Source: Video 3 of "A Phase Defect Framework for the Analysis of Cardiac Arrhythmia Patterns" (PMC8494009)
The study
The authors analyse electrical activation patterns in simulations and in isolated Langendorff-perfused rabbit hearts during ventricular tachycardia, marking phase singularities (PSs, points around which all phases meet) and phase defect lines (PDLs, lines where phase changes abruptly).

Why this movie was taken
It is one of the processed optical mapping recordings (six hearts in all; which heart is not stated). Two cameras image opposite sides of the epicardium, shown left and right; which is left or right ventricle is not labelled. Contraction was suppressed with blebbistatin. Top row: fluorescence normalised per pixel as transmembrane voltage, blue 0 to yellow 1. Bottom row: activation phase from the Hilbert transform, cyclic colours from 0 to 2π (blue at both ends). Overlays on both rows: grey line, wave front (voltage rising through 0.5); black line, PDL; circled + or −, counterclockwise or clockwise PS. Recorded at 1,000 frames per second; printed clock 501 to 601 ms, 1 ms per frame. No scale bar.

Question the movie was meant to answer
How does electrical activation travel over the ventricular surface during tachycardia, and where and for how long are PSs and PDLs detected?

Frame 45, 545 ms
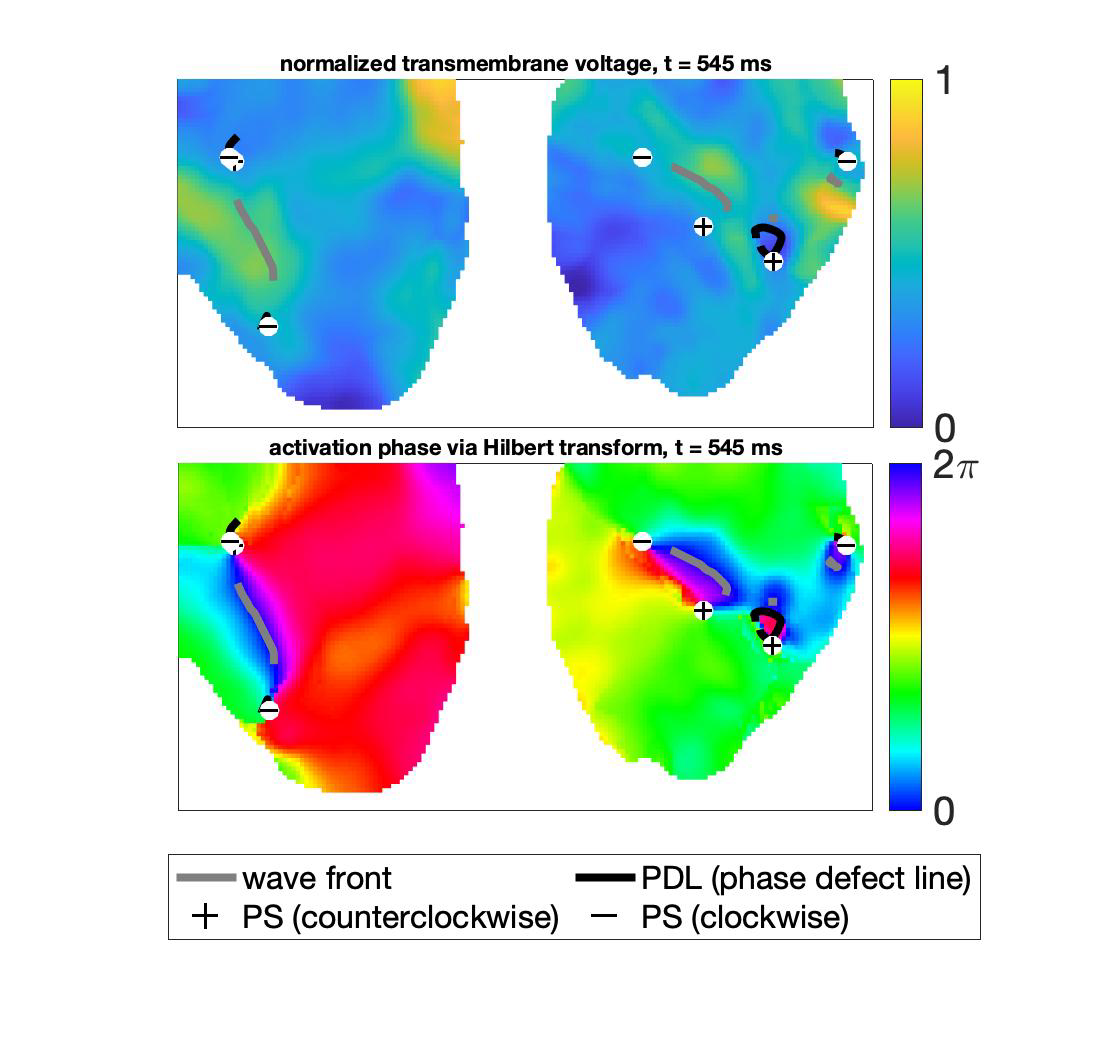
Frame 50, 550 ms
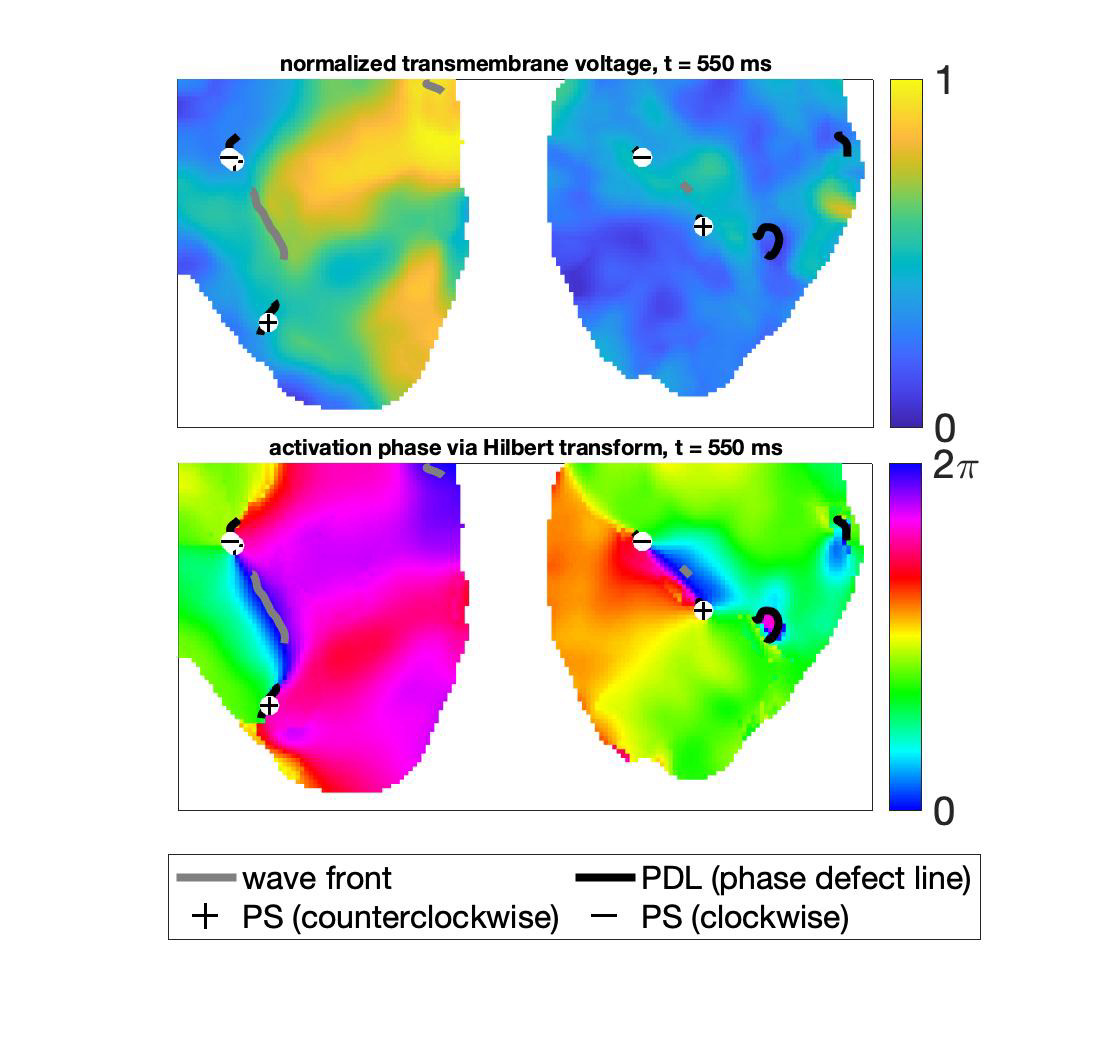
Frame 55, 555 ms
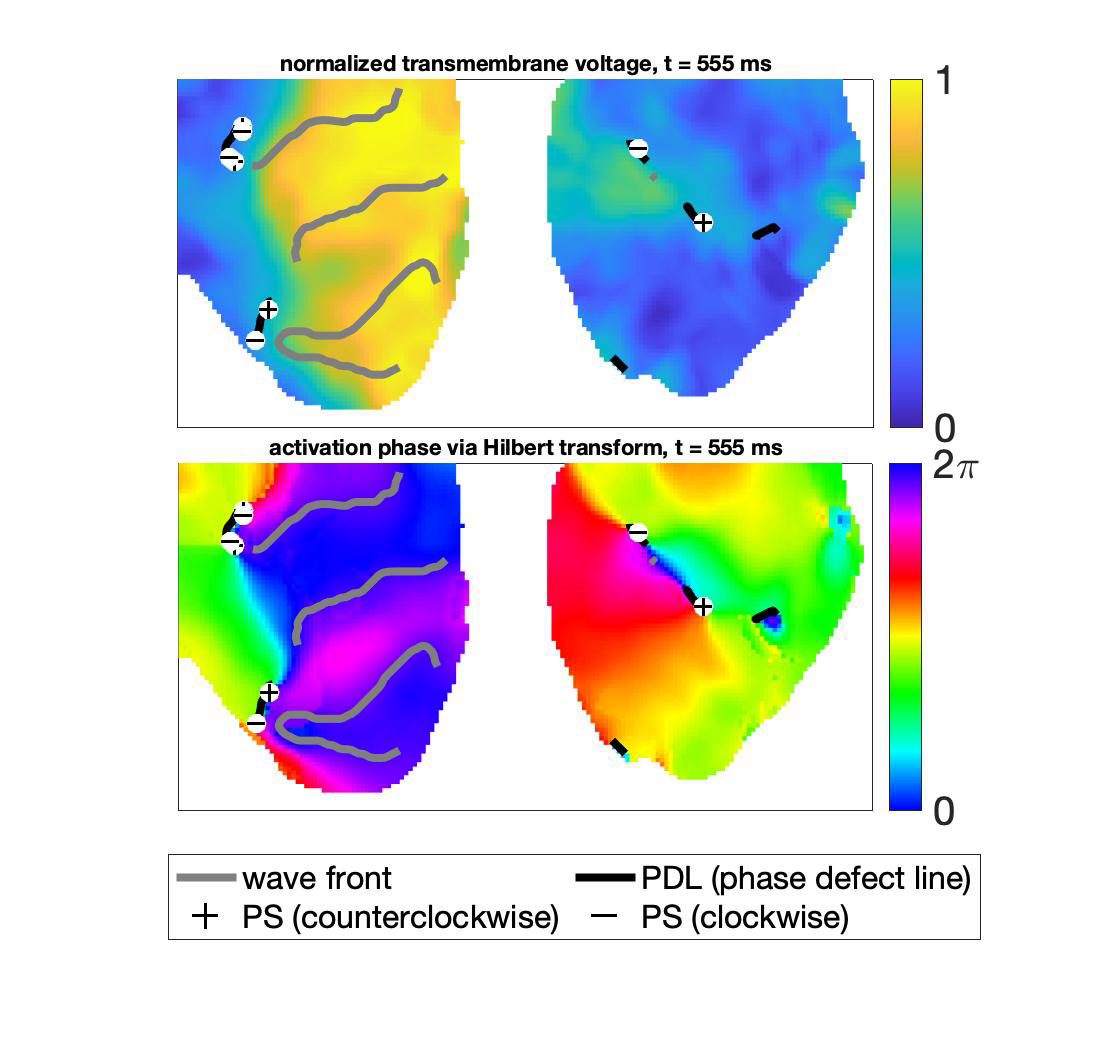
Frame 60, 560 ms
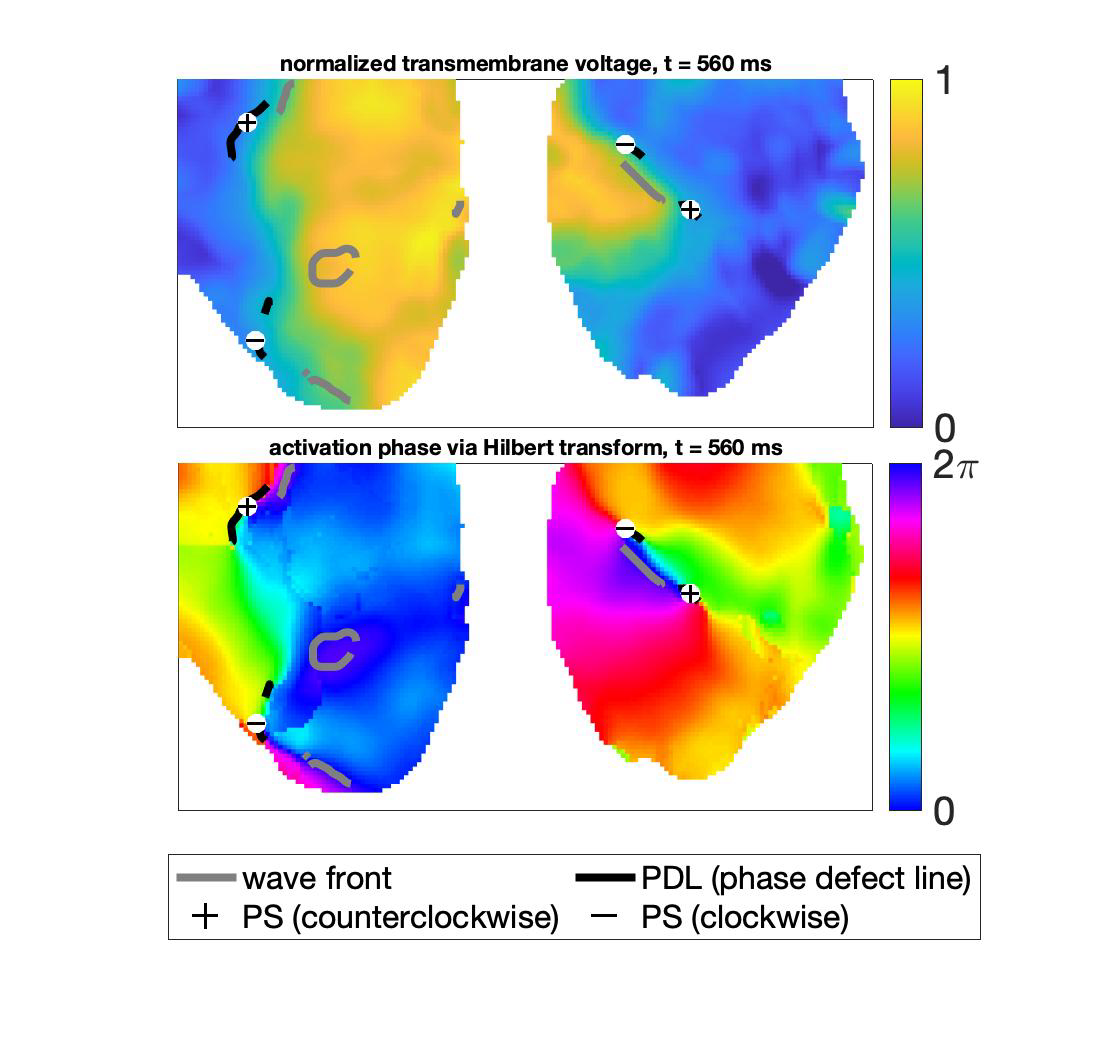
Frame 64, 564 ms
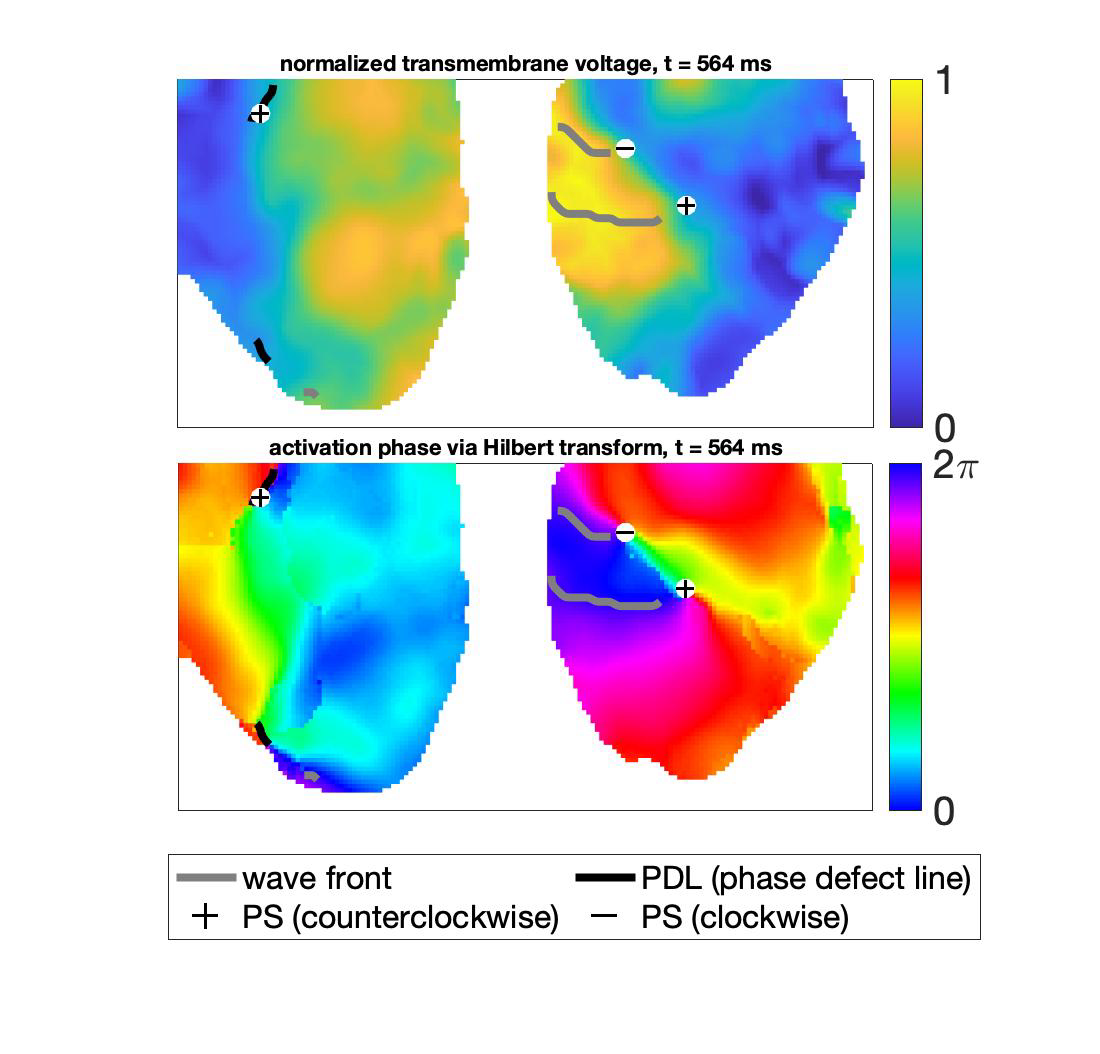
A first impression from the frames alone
The near flank may be re-excited from the left view's far flank, not only through the gap. Seen: by 549-552 ms the right surface is almost quiescent and the gap front has shrunk to a speck, yet the near flank depolarises at 553-558 ms. The left far flank rises strongly just before (about 542-552 ms). At 549-555 ms a phase-advanced speck and then a short PDL appear at the apical outer edge of the right near flank, soon after the left apical far-flank site rises. Inference: if these edges adjoin, a wave wrapping round the unseen margin could supply the near flank, making the closed clockwise path partly apparent. Against this, the first visible depolarisation lies beside the gap and the edge speck does not visibly invade, so slow gap conduction or a deeper link remains possible.

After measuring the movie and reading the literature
Gap, not hidden margin, probably re-excites heart flank
In one beat of this rabbit-heart tachycardia movie, a quiet flank fires again just after a weak, slow wave crosses a narrow gap beside it; a wave from the unseen edge of the heart is not needed, although it cannot be ruled out.

What cannot be tested comes first. The movie has no lesion, depth signal, raw optical trace or registration of its two views, so neither the trigger of the near flank nor whether the two edges adjoin can be shown.

The first reader's observation is sound. In beat 2 the right view goes quiet (5% above half voltage at 550-553 ms), the drawn gap front shrinks from about 1000 pixels at 541 ms to none at 551, and the near flank then rises from 0.3 to 0.88 by 564, while the left view's far flank climbs from 0.24 to 0.80. A bump of about 0.05-0.07 appears in three rows at the apical edge at 550-555.

The margin explanation is not supported as the main one. The grey front marks only a crossing of 0.5; its disappearance does not mean gap activity has stopped. A low-amplitude peak can be followed from the far side (538-541) into the near flank (560-562) in 3 of 7 gap rows; in 4 it breaks before the near bank. When the gap is erased and refilled by blurring its surroundings, 0 of 21 row tests give such a crossing. Two-bank blends fail as well, though blur still explains 37-78% of gap variance. In half-rise time the gap side leads the margin by more than 1 ms in 10 of 15 rows.

Several results go the other way. The margin leads the interior by at least 1 ms in 5 of 15 upper rows, and leads the detected gap side in 3, where the detector chose the basal side beyond the block. Lower down the outer flank is nearly simultaneous in beat 2, unlike beat 1. The left margin precedes the right by 7-12 ms at mid-height, but the lag varies by row and lagged correlation is unspecific here. At the last frame the margin's phase is ahead of the gap's. A fused margin wave therefore keeps about 17%, or 15% in the specific form given. The apical speck does not spread; its neighbours reach the same phase at 562-565.

Repetition is weak. Beat 1 begins before the clip and its row count is 4 gap-led, 6 margin-led, with failed bank detection. Beat 3 shows no crossing and is uninformative. Neither other movie shows the event by eye.

The source paper states that rotors do not complete epicardial turns and that excitation surfaces from deeper layers; its Figures 2, 13 and 14 do not show this beat. A deeper link keeps about 20%. Gap-mediated near-complete loops and waves leaving a camera's view are known kinds. What is left is one beat in one movie, timed, with its cause open.

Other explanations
(A) Margin wrap-around as the main supply: about 8%. Needs adjoining edges (cannot be tested here) and the margin leading. For: left-view right margin leads right-view left margin by about 7-12 ms at rows 12-18 in both beats; whole-trace lag 8 ms, r=0.94-0.95. Against: lag is not uniform (19 ms base, 17 ms apex); gap side leads in 10 of 15 rows; lagged correlation of periodic traces is weak, since unrelated edges also reach 0.9.

(B) A secondary margin contribution in beat 2, fusing with the gap wave: about 17%. For: margin leads the interior by at least 1 ms in 5 of 15 rows; beat-2 half-rise is flat at 556.3-556.4 over x47-51 (rows 10-14) where beat 1 had a gradient; a late 1.5-pi line at x=51, about 0.5 ms after the margin. Against: rows 9-18 show under 1 ms, below the frame interval; an early upper margin also fits a curved gap wave or deep emergence, and beat 1 shows a similar upper-row pattern.

(C) Breakthrough from a deeper link, without surface gap conduction: about 20%. For: the paper invokes surfacing from deeper layers; the surface peak breaks in 4 of 7 rows. Against: a continuous path in the other 3. Surface data cannot separate this from a shallow sub-gap path.

(D) Display or mixing artefact only: about 5%. Against: 0 of 21 refill controls reproduce the crossing; no repeated or spliced frames were seen at 540-564. For: blur explains part of the gap signal.

Edge speck: probably an edge view, scattered light or electrotonic image of the left-view wave; inferred. It mildly supports adjoining edges, not re-excitation. (B) can coexist with the main explanation, so the odds are not exclusive.

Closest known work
Nearest: PMC8494009 (source, opened). Same recordings; incomplete surface rotation and deep surfacing as a general scenario. Left over: the measured gap crossing in one beat, and the weak margin evidence.

PMC13705599 (passages opened): simulated paired complete and near-complete loops with a gap between two obstacles, plus rat VF mapping. Same kind of geometry; no rabbit VT or unseen-margin test.

PMC12575307 (passages opened): paired complete and near-complete VT loops in models; no optical timing.

PMC5811559 (passages opened): RHYTHM; states the general field-of-view problem and panoramic mapping as remedy.

PMC13327769 (passages opened): panoramic rabbit mapping, method only.

PMC4593299 (abstract only): double-loop VT with a central isthmus in canine infarct border zone; different species and substrate.

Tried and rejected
Edge-to-edge lag correlation as an adjacency test: rejected, unrelated edges of periodic signals also reach about 0.9.

Max-slope time inside the gap: unreliable where slope is below 0.04.

Automatic near-bank detection in beat 1: failed in rows 8-12 (far bank chosen or no value), so beat 1 is not counted as a repeat.

Phase at clock 601 as a beat-3 test: margin about 3.6 rad, near flank about 3.3, gap 2.6-2.8. The margin is ahead there, which leans against a gap lead, but no upstroke had occurred.

Beat 3 as a natural loss-of-gap test: gap peak nearly simultaneous (581-586) and near flank not re-fired by 601; uninformative because the left view is late too and the clip ends.

Gap as pure optical mixing: rejected as sufficient, though blur explains part of the variance.

